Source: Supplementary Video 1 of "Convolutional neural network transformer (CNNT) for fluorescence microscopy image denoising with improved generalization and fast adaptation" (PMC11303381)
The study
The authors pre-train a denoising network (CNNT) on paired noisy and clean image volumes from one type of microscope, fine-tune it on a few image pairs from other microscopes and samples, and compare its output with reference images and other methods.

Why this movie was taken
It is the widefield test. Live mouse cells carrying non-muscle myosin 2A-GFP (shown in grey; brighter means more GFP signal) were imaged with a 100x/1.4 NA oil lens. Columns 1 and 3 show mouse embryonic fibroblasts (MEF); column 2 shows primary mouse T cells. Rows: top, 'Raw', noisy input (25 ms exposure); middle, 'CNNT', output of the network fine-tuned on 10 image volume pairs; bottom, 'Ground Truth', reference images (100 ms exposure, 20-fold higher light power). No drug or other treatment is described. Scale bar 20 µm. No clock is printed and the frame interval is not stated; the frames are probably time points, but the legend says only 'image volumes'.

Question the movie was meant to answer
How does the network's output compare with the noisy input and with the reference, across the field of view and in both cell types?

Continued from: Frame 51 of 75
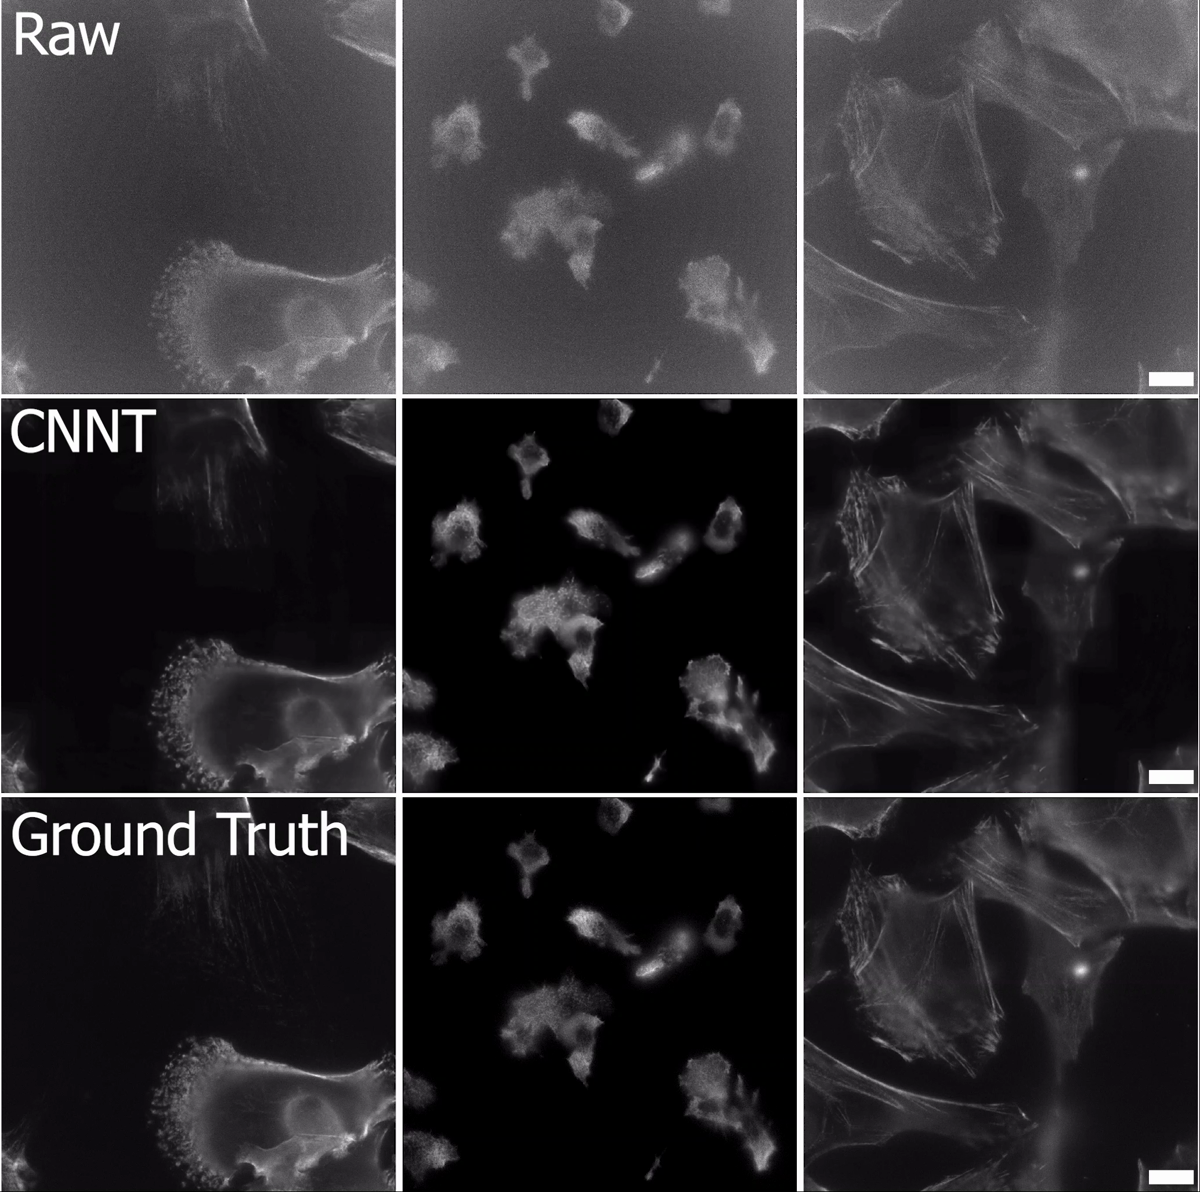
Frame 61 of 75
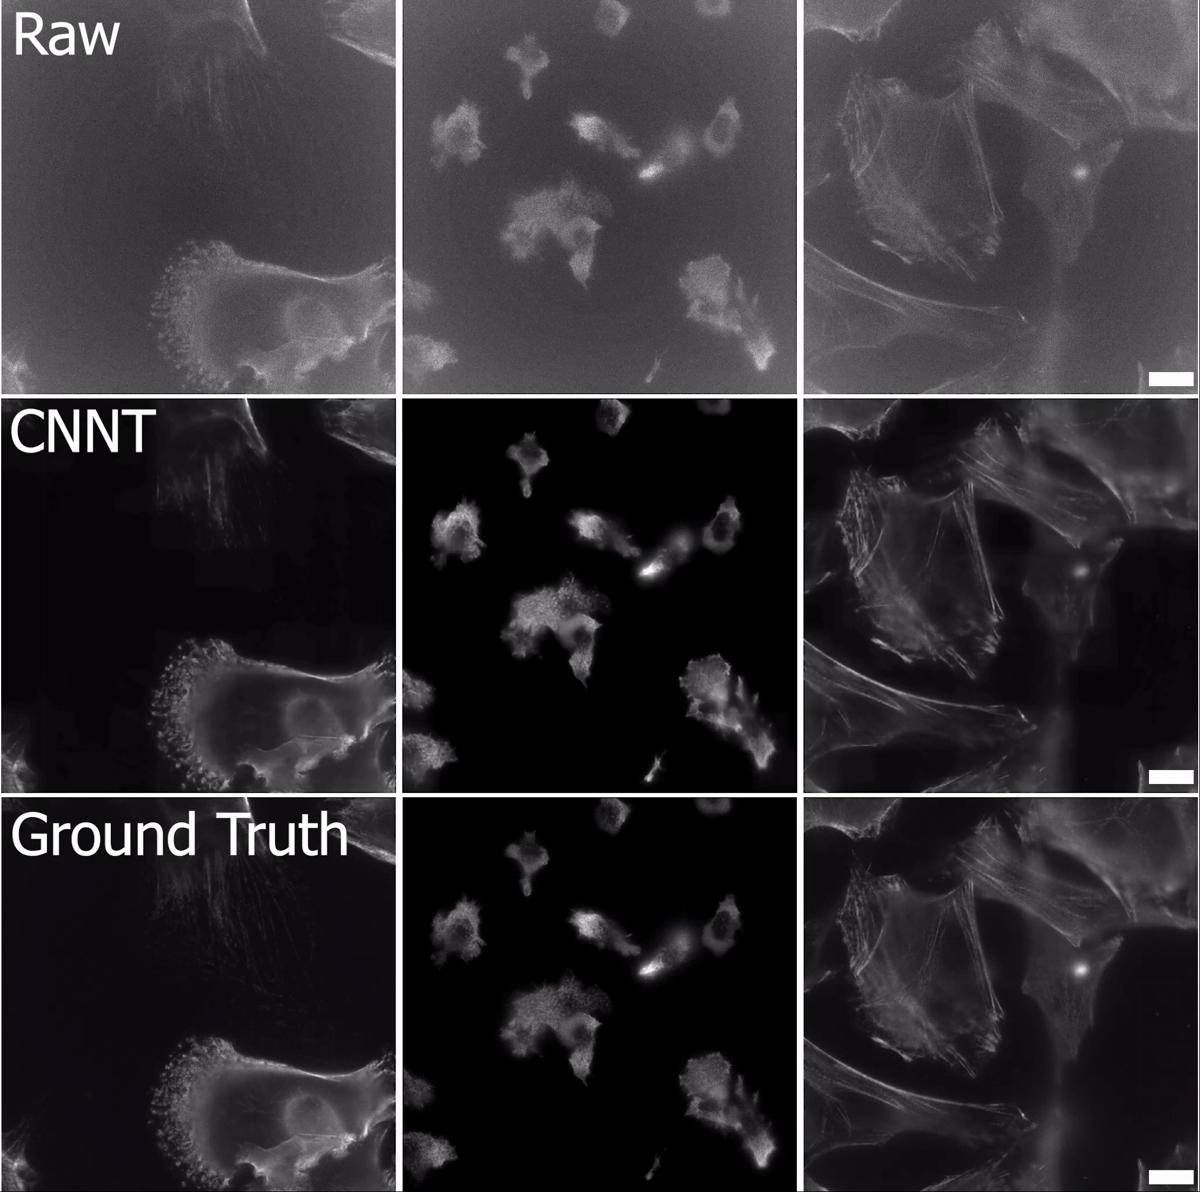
The curved T cell now gathers myosin 2A into a tight cap at the end facing the elongated cell. The cap brightens progressively and that end draws in by about 1 µm, while the far half dims and stays blurred. Bleaching or simple lifting cannot account for a local gain, and the raw input and reference both show it. Filament assembly and cortical flow toward that pole probably both contribute; in other migrating T cells, ROCK activates myosin 2A at the trailing edge (PMC4136924). The end may also be thickening, which would add signal in widefield.

The elongated T cell behaves similarly but is slowing: its broad end draws in by only about another 1 µm around a compact myosin patch, and fine spikes now fringe the edge, probably retraction fibres still stuck to the glass. The lower cell of the pair also pulls its tip in by 1–2 µm as its myosin brightens, and leaves pointed strands where its body used to reach. So three T cells now contract toward a myosin-rich end, none with a clear advancing front. The oval T cell, with dimmer myosin behind it, creeps on by about another micrometre.

The fibroblasts keep their cables and marginal streaks, with no comparable myosin redistribution.

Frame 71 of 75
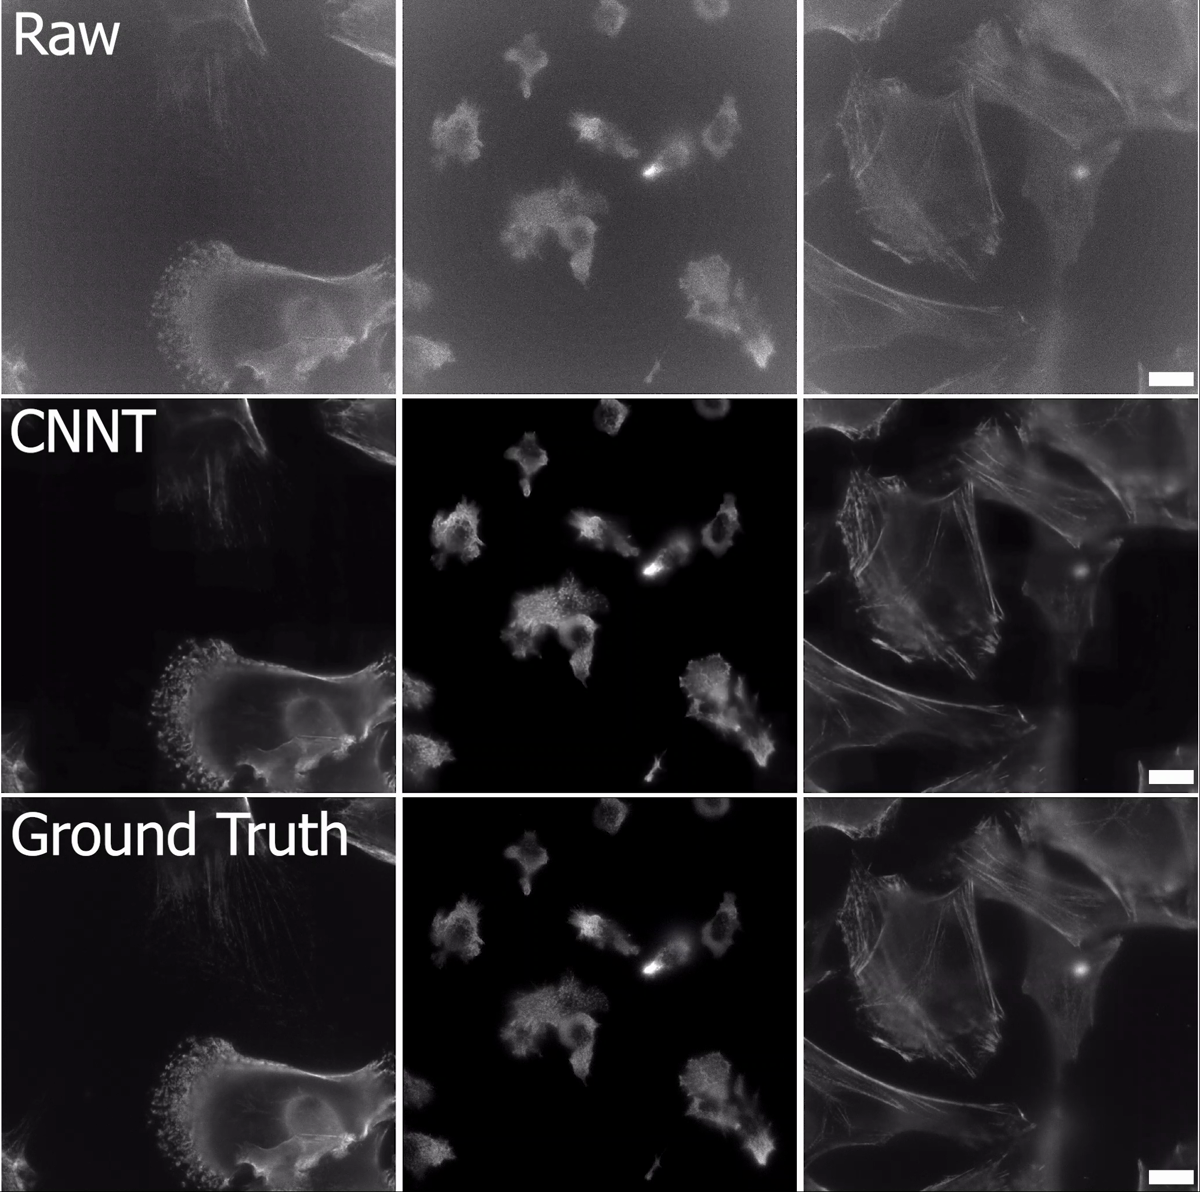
The curved T cell is still contracting toward its myosin-rich pole. The cap becomes brighter and more compact step by step as that end draws in by about another 1.6 µm, and the raw input, network output and reference all agree. Continued gain in the cap alongside retreat of the same end fits a self-reinforcing process: contraction pulls cortex and its filaments inward, and the added myosin probably contracts further. Part of the rise could still come from the end shortening and thickening. The far half has rounded into a dim, blurred ring around a darker centre, probably the nucleus, as if the body has lifted; it does not advance.

The elongated T cell has almost stopped shortening, keeping its patch and tip nearly in place; remaining adhesions or the packed cell body may be resisting. The lower cell of the pair still draws in its capped tip by about 1 µm. The oval T cell nearly stops travelling and instead pushes out a new projection, about 2 µm long, from its myosin-rich end. This could be a turn or a second, competing front. In the clump, one lobe rounds slightly around its dim nucleus.

The fibroblasts keep their cables and marginal streaks, still anchored under apparent tension.

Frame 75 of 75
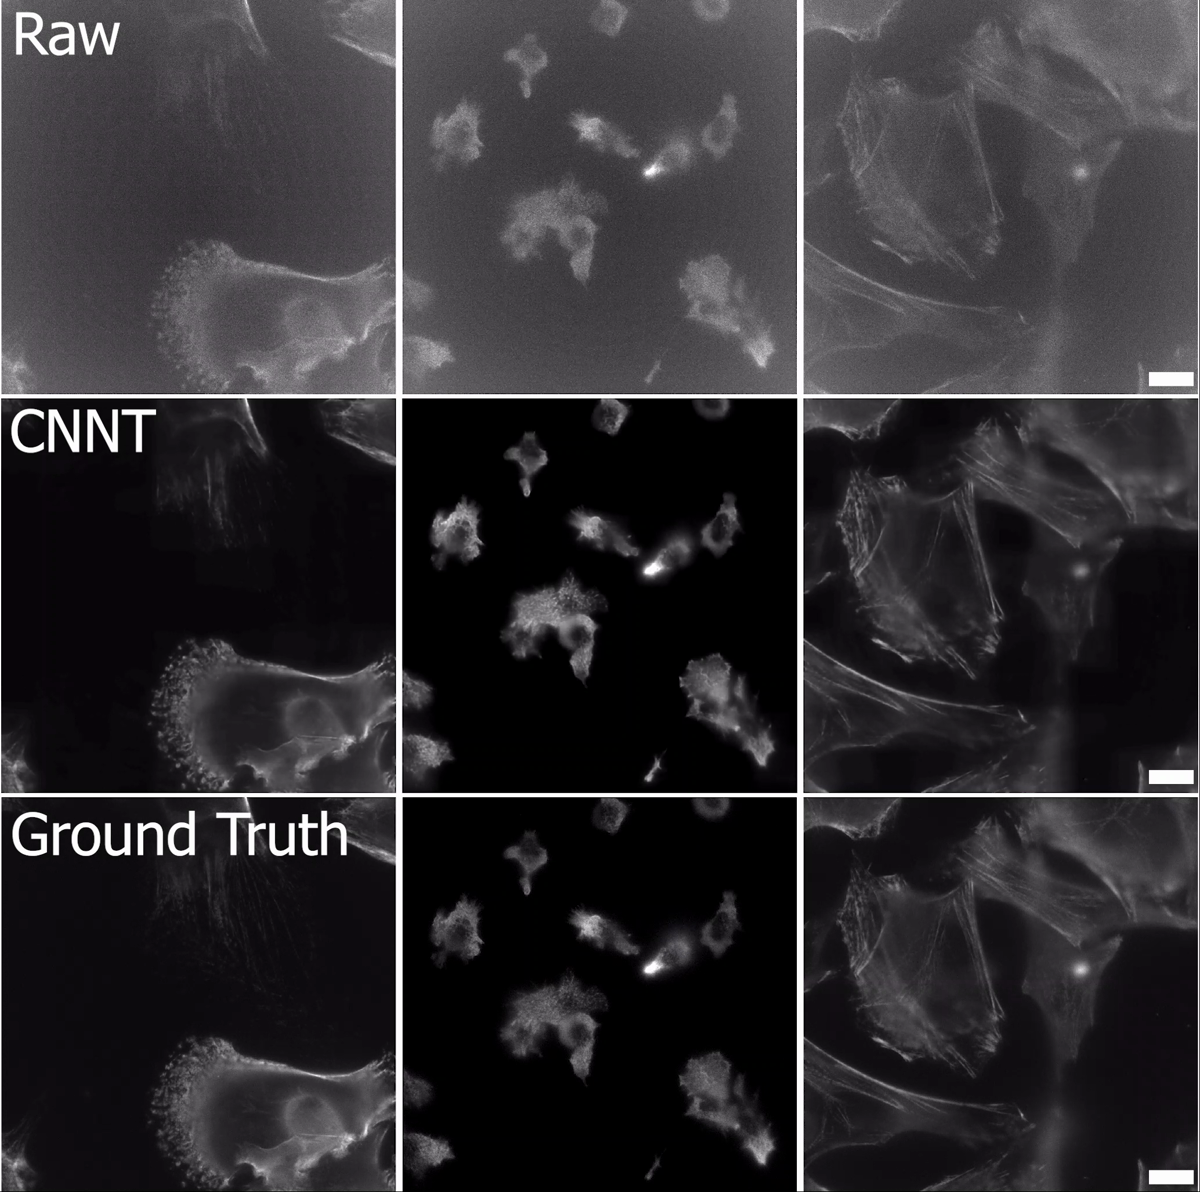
The T cells keep the polarity they have built up, with little visible step beyond it in this short closing interval. The curved T cell holds its compact myosin 2A cap, the lower cell of the pair holds its bright tip, and the elongated cell holds its patch and narrow tip; none retreats by more than about half a micrometre. The oval T cell's new projection lengthens slightly. Four frames are too few to tell a pause, in which contraction is balanced by adhesion and cortical resistance, from retraction too slow to show. The contracting cells have not migrated, whereas the oval cell and the one at the upper edge have each shifted by about 7 µm over the movie.

The fibroblasts also keep their cables and marginal streaks, so their myosin architecture has persisted while some T cells reshaped theirs, probably because anchored bundles resist the contraction that a T-cell cortex yields to.

The network preserves both kinds of organisation, but not every intensity: the upper fibroblast's finest fibres remain clearer in the reference, the elongated T cell's patch stands out less in the network output, and the ragged T cell has grown brighter there although it dims at its peak in the reference. Myosin enrichment is thus better judged from the reference.

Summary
Non-muscle myosin 2A assembles into filaments that pull on actin. Whether that pull holds a cell's shape or changes it probably depends on how firmly the actin is anchored. In the fibroblasts, measured cables shift by less than half a micrometre through all 75 frames and the marginal streaks keep their arrangement, fading slightly, probably from bleaching; this fits tension balanced by stable adhesions.

The T cells remodel in two ways. Three contract toward one end. The elongated cell draws in its broad end by about 10 µm, mostly from frame 21 to 61, around a growing myosin patch while its narrow tip stays fixed. The curved cell's dim end retreats by about 8 µm from the start; its brightest myosin switches to that end between frames 21 and 31 and forms a compact cap by frame 61. The lower cell of a pair builds a similar cap from frame 31 onward. Redistribution by cortical flow and local assembly probably both contribute. None shows a clear advancing front. Two others travel: the oval cell and one at the upper edge each shift by about 7 µm with myosin bright on the trailing side. Another cell enters at that edge. Real times are unknown.

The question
The movie answers this partly. Throughout, the network removes most of the haze and noise and recovers the fibroblast cables, marginal streaks and T-cell outlines. It also follows the T-cell shape changes and the cap seen in the reference. Agreement is weaker for faint or small features: the upper fibroblast's fine fibres extend farther in the reference, a compact bright spot in one fibroblast is dimmer in the network output, and a small fragment near the T cells is brighter. Brightness over time also departs. From frame 1 to 75 the ragged T cell's total signal rises by about 40% in the network output but stays level in the reference; the elongated cell's drops by about 40% by frame 51, against about 6%. One display scaling for the panel cannot explain changes in opposite directions. So shape is recovered better than intensity. No error measurements or competing methods are shown here.

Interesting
The curved T cell reverses its myosin polarity and builds its cap facing the elongated cell's attached tip. Contact or a local signal might set its rear, but the pair's capped tip forms with no visible neighbour beside it, so contact is not required in general. The reversal is clear; a role for the neighbour is speculative. Compare cap position in isolated and touching cells, then inhibit ROCK with a RhoA reporter present.

The lower pair of T cells replaces a fairly smooth side with several pointed projections by frame 61. Their tips stay in place while the cell body withdraws, which favours retraction fibres left at adhesions over new protrusions. I am fairly sure of the change, moderately sure of its cause. Image membrane, actin and an adhesion marker together.

The oval cell and the upper-edge cell move both sides the same way with myosin behind, unlike the cells contracting in place. This favours crawling over drift, and the oval cell later extends a projection from its former rear, perhaps turning. The displacements are fairly certain, the mechanism less so. Track whole cells over known times with adhesion imaging and beads to report fluid flow.

